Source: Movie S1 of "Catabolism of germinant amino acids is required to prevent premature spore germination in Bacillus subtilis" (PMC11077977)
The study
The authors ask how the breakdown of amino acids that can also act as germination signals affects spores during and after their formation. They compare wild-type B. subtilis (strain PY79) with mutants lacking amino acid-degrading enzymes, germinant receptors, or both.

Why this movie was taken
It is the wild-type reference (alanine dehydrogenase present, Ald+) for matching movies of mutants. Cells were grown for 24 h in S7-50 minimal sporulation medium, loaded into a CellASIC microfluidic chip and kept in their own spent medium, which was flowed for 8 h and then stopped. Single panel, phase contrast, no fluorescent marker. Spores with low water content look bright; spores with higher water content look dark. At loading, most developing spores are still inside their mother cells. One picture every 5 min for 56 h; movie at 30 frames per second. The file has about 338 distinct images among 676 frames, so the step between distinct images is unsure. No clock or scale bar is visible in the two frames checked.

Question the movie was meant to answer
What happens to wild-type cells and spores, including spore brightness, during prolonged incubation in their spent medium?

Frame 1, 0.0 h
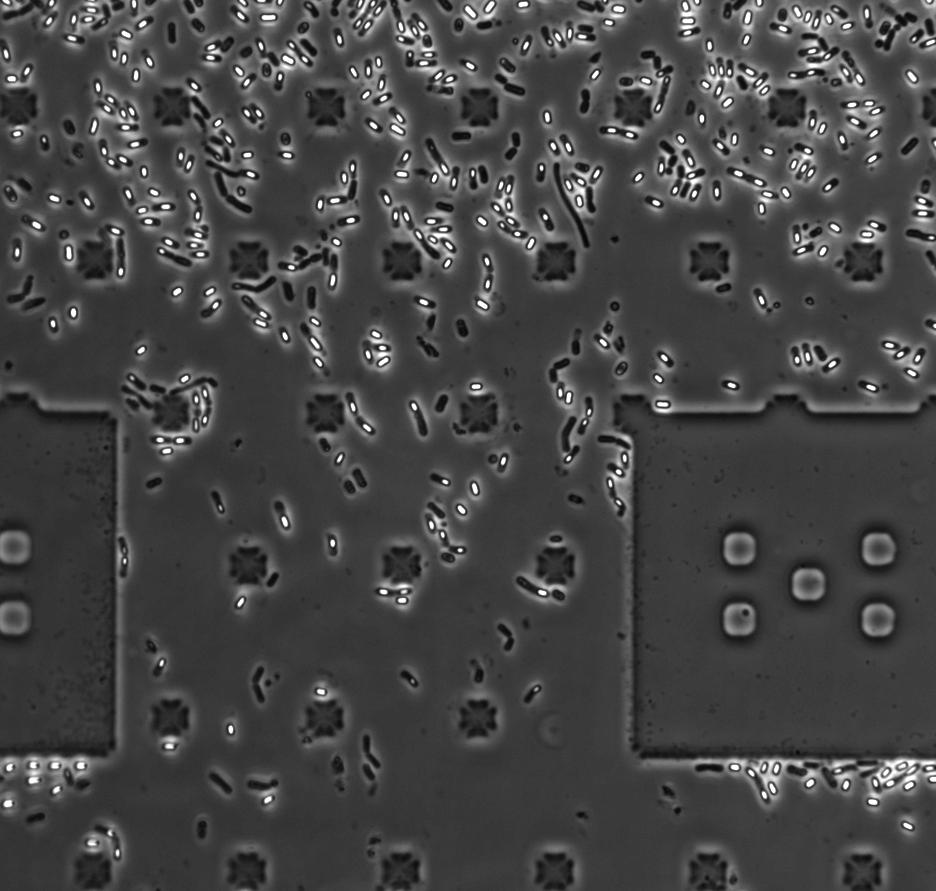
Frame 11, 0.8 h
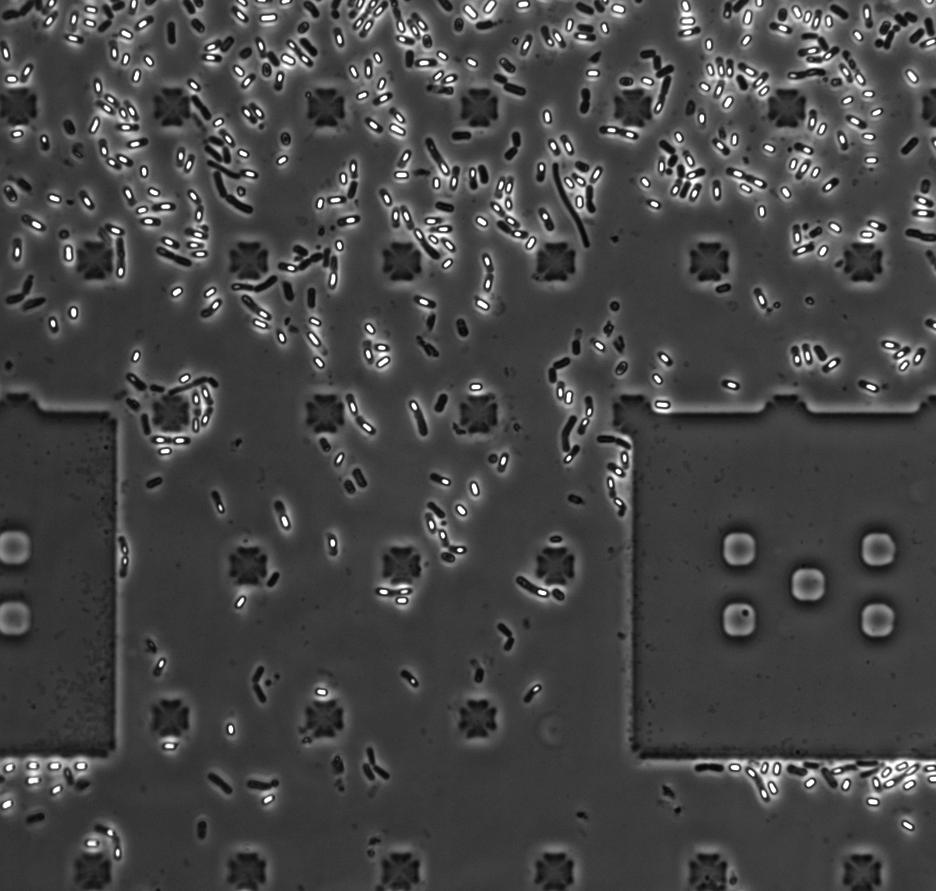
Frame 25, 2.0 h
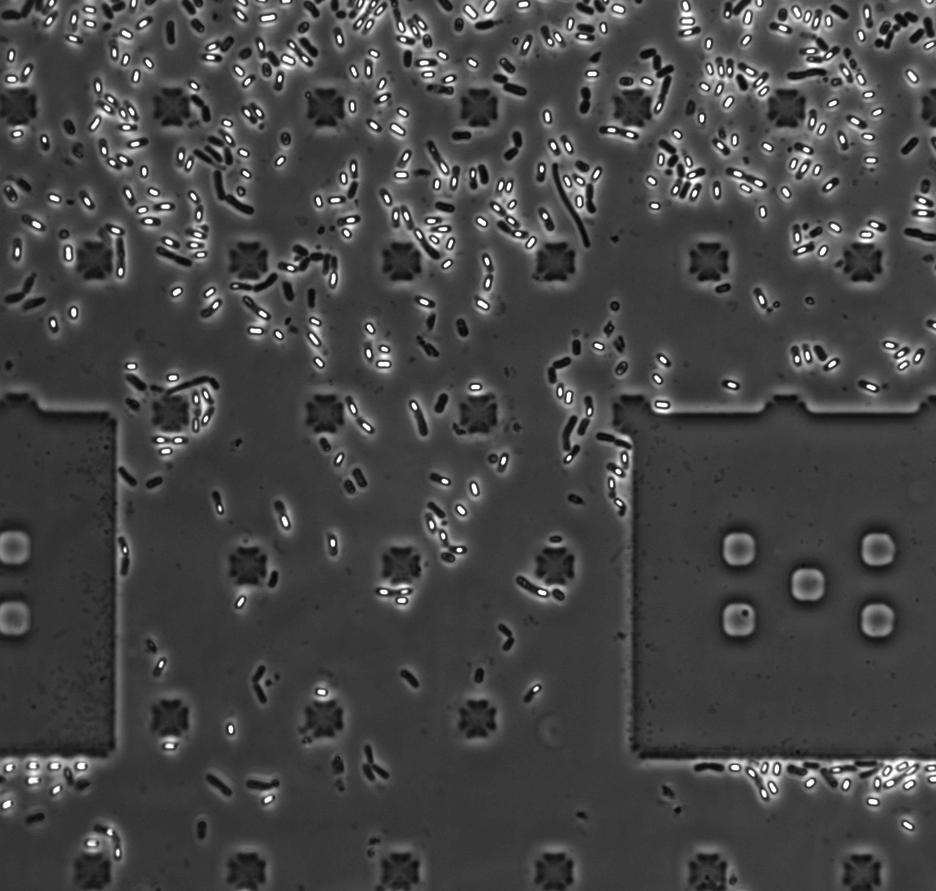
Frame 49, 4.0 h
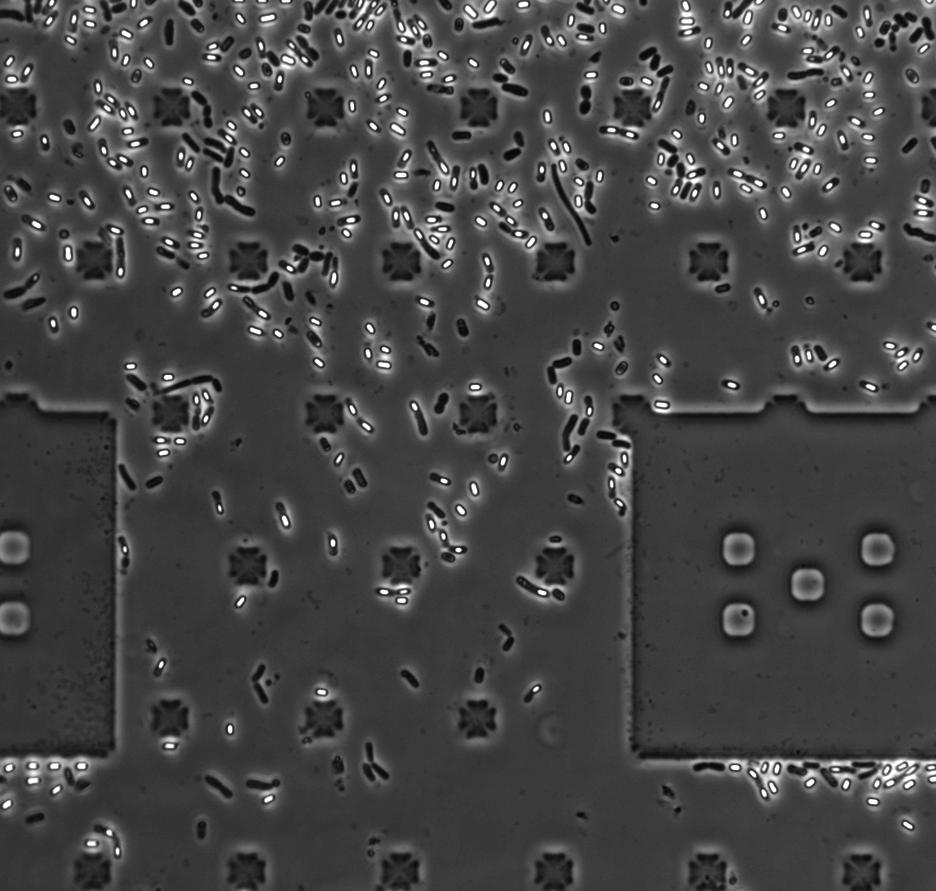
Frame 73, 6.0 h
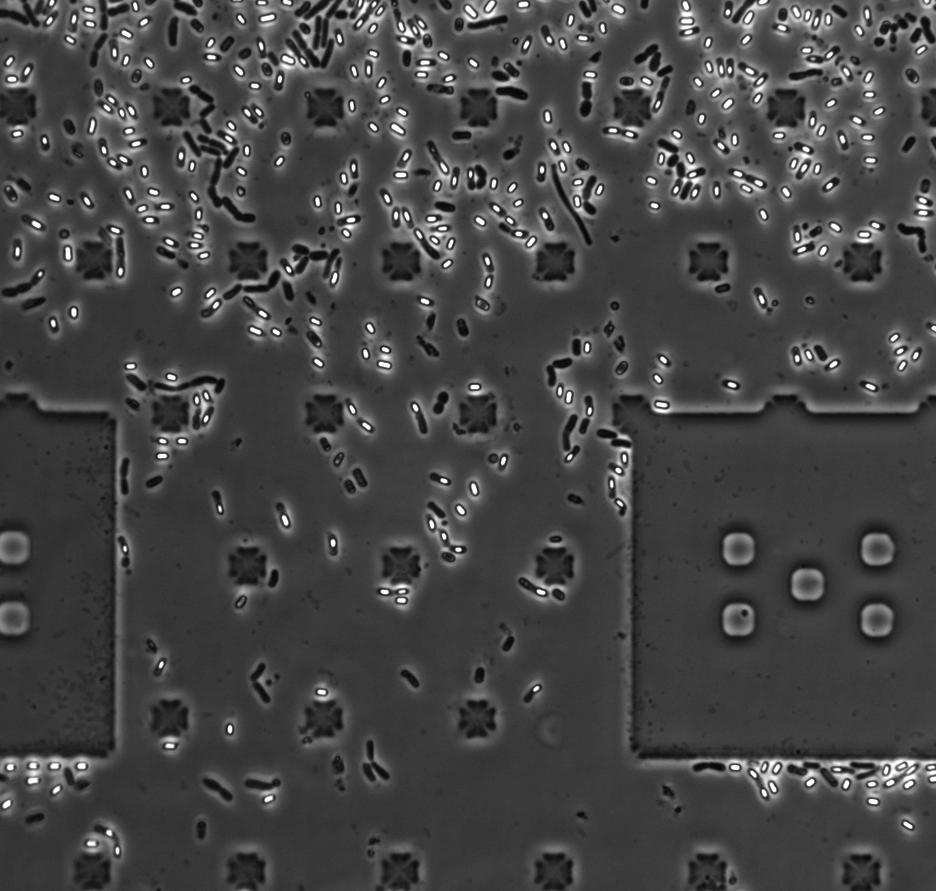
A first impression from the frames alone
A late forespore becomes fully bright, then goes dark again about 1-1.5 h later in the same chain. Seen: a faint forespore brightens from about 2 h, is fully bright by about 3.5 h and is dark between about 4.5 and 5.0 h, while the surrounding chain stays dark and in place. Established: brightness reports a dehydrated core, and germination-like loss of dipicolinic acid lets the core rehydrate. Inference: a wild-type forespore may have completed dehydration and then germinated prematurely inside its mother cell. This would mean that Ald lowers the chance of premature germination without removing it, with risk perhaps highest just after receptors and cortex mature. An unstable cortex, mother-cell death or a tilt of the forespore could look the same. It is one event.

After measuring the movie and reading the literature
A developing spore turns bright, then germinates early
In normal bacteria one spore still inside its mother cell became bright and went dark again about two hours later, one of 14 such losses among 329 spores, while none was found among 510 spores of a strain lacking the GerA germination receptor.

A spore forming inside its mother cell should dry out, turn bright and stay bright. In the wild-type movie one forespore does not. It brightens over three hours, stays near maximal until about 4.3 h, sags for half an hour and is as dark as the surrounding cell by 5 h. It is bright for about 2 h, slightly longer than the reader judged. A bright neighbour, the background and sharpness are steady and drift is at most half a pixel. The rod around it neither lyses nor lengthens in the next hours; it swings away only after the spore has darkened, while its sister grows and divides.

What is untested comes first: there is no reporter for dipicolinic acid or for the receptor, each strain is one movie, and among forespores that brighten during filming the strains cannot be separated (1 of 14 against 0 of 35). The trigger is unknown.

The wider comparison is clearer. By one tracking rule plus inspection of ended tracks, 14 of 329 wild-type spores lost brightness, none of 510 without GerA and none of 311 without both GerA and alanine dehydrogenase. The method does find losses, in wild type and abundantly in the alanine dehydrogenase mutant. The main rival, that small abnormal forespores simply collapse, was tested: spores with a small bright core, the target among them, were lost in 6 of 13 wild-type cases against 8 of 316 larger ones, and in 0 of 87 and 0 of 108 cases lacking GerA. The cut-off was chosen after seeing the events and display levels differ slightly between movies. Premature germination through GerA is therefore the best reading of this event, by inference from its class.

Three results went against our ideas. The rate of loss in the alanine dehydrogenase mutant was lowest, not highest, in the first two hours after brightening (approximate). Losses inside mother cells do not leave measurably less outline than free ones (p = 0.22). No regrowth of the darkened cell was seen.

The source paper already counts this class: 5.3% of 359 wild-type spores in this same movie, said to agree with earlier work that I could not open. Fig. 2D shows loss inside a mother cell in the mutant, while the wild-type rows of Fig. 2D and Fig. S3 show only lasting spores. So that alanine dehydrogenase lowers but does not abolish such loss is in print. What remains is a full single-cell time course and a post hoc hint, in one movie, that small late forespores bear most of the risk.

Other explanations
1. Receptor-independent collapse of an abnormal forespore (weak cortex or coat); about 10%. For: the target is small-cored and sags before collapse, like the other in-mother-cell cases. Against: 0 of 87 and 0 of 108 small-core spores are lost without GerA. A combined form, imperfect spore germinating through GerA, is compatible with the best reading and not excluded.
2. Mother-cell death causing the loss; about 3%. Against: the rod stays dark and intact for hours.
3. Tilt, focus or movement; about 2%. Against: neighbour, background and sharpness steady; the cell swings only afterwards.
4. Display scaling or repeated frames; below 1%.
5. Trigger by loading stress or local alanine: not excluded and untested. All 14 losses fall in the first 6.7 h, within the 8 h of flow, and three in-mother-cell losses at 0.5-0.7 h. It concerns the trigger, not GerA itself.

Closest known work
PMC11077977 (source, opened): nearest. Same movie and same class of loss, counted at 5.3%; GerA needed for loss in Ald-. What is left: one full wild-type time course inside an intact mother cell, and the concentration of wild-type losses in small-core forespores (6/13 against 8/316, post hoc).
Its reference 31: cited there for the low wild-type loss and for GerA-dependent premature germination of abnormal spores; not found in my searches and not opened, and it may already contain what is left.
PMC11841064 (review, passages opened): loss of SpoVAA or SpoVAB gives premature germination that gerA deletion suppresses; mutants, no timing.
Original on B. anthracis alanine racemase mutants germinating inside the mother cell: known only from the source's discussion.
PMC7911427 (yncD): search summary only, not opened.

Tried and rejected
- Focus, drift, repeats: rejected.
- My earlier idea that in-mother-cell losses leave less outline than free ones: came out against it (contrast 11-45 in five cases against 17-96 in eight, p = 0.22; target 49); withdrawn.
- 'Risk highest just after maturation': came out against it.
- Adjacent-dark-body proxy for 'in a mother cell' missed the target and one other of the six inspected cases; not used for any rate.
- Regrowth of the darkened cell: no lengthening measured.
- First spot tracer slid to the halo; its spot values are discarded, its fixed-window controls kept. In a check the maximum is halo before 2.5 h and after 4.7 h.
- Two of 16 wild-type calls (11.7 and 12.5 h) and all three Ald- GerA- calls were false by eye.
- Ald- automated counts are approximate: several of 20 sampled calls did not clearly darken.
- Earlier denominators (358, 542, 320) mixed tracks of different kinds; the border-excluded ones of a check are used now. My 14/329 (4.3%) is below the paper's 19/359 (5.3%); losses near borders (about 18 px) were not counted.

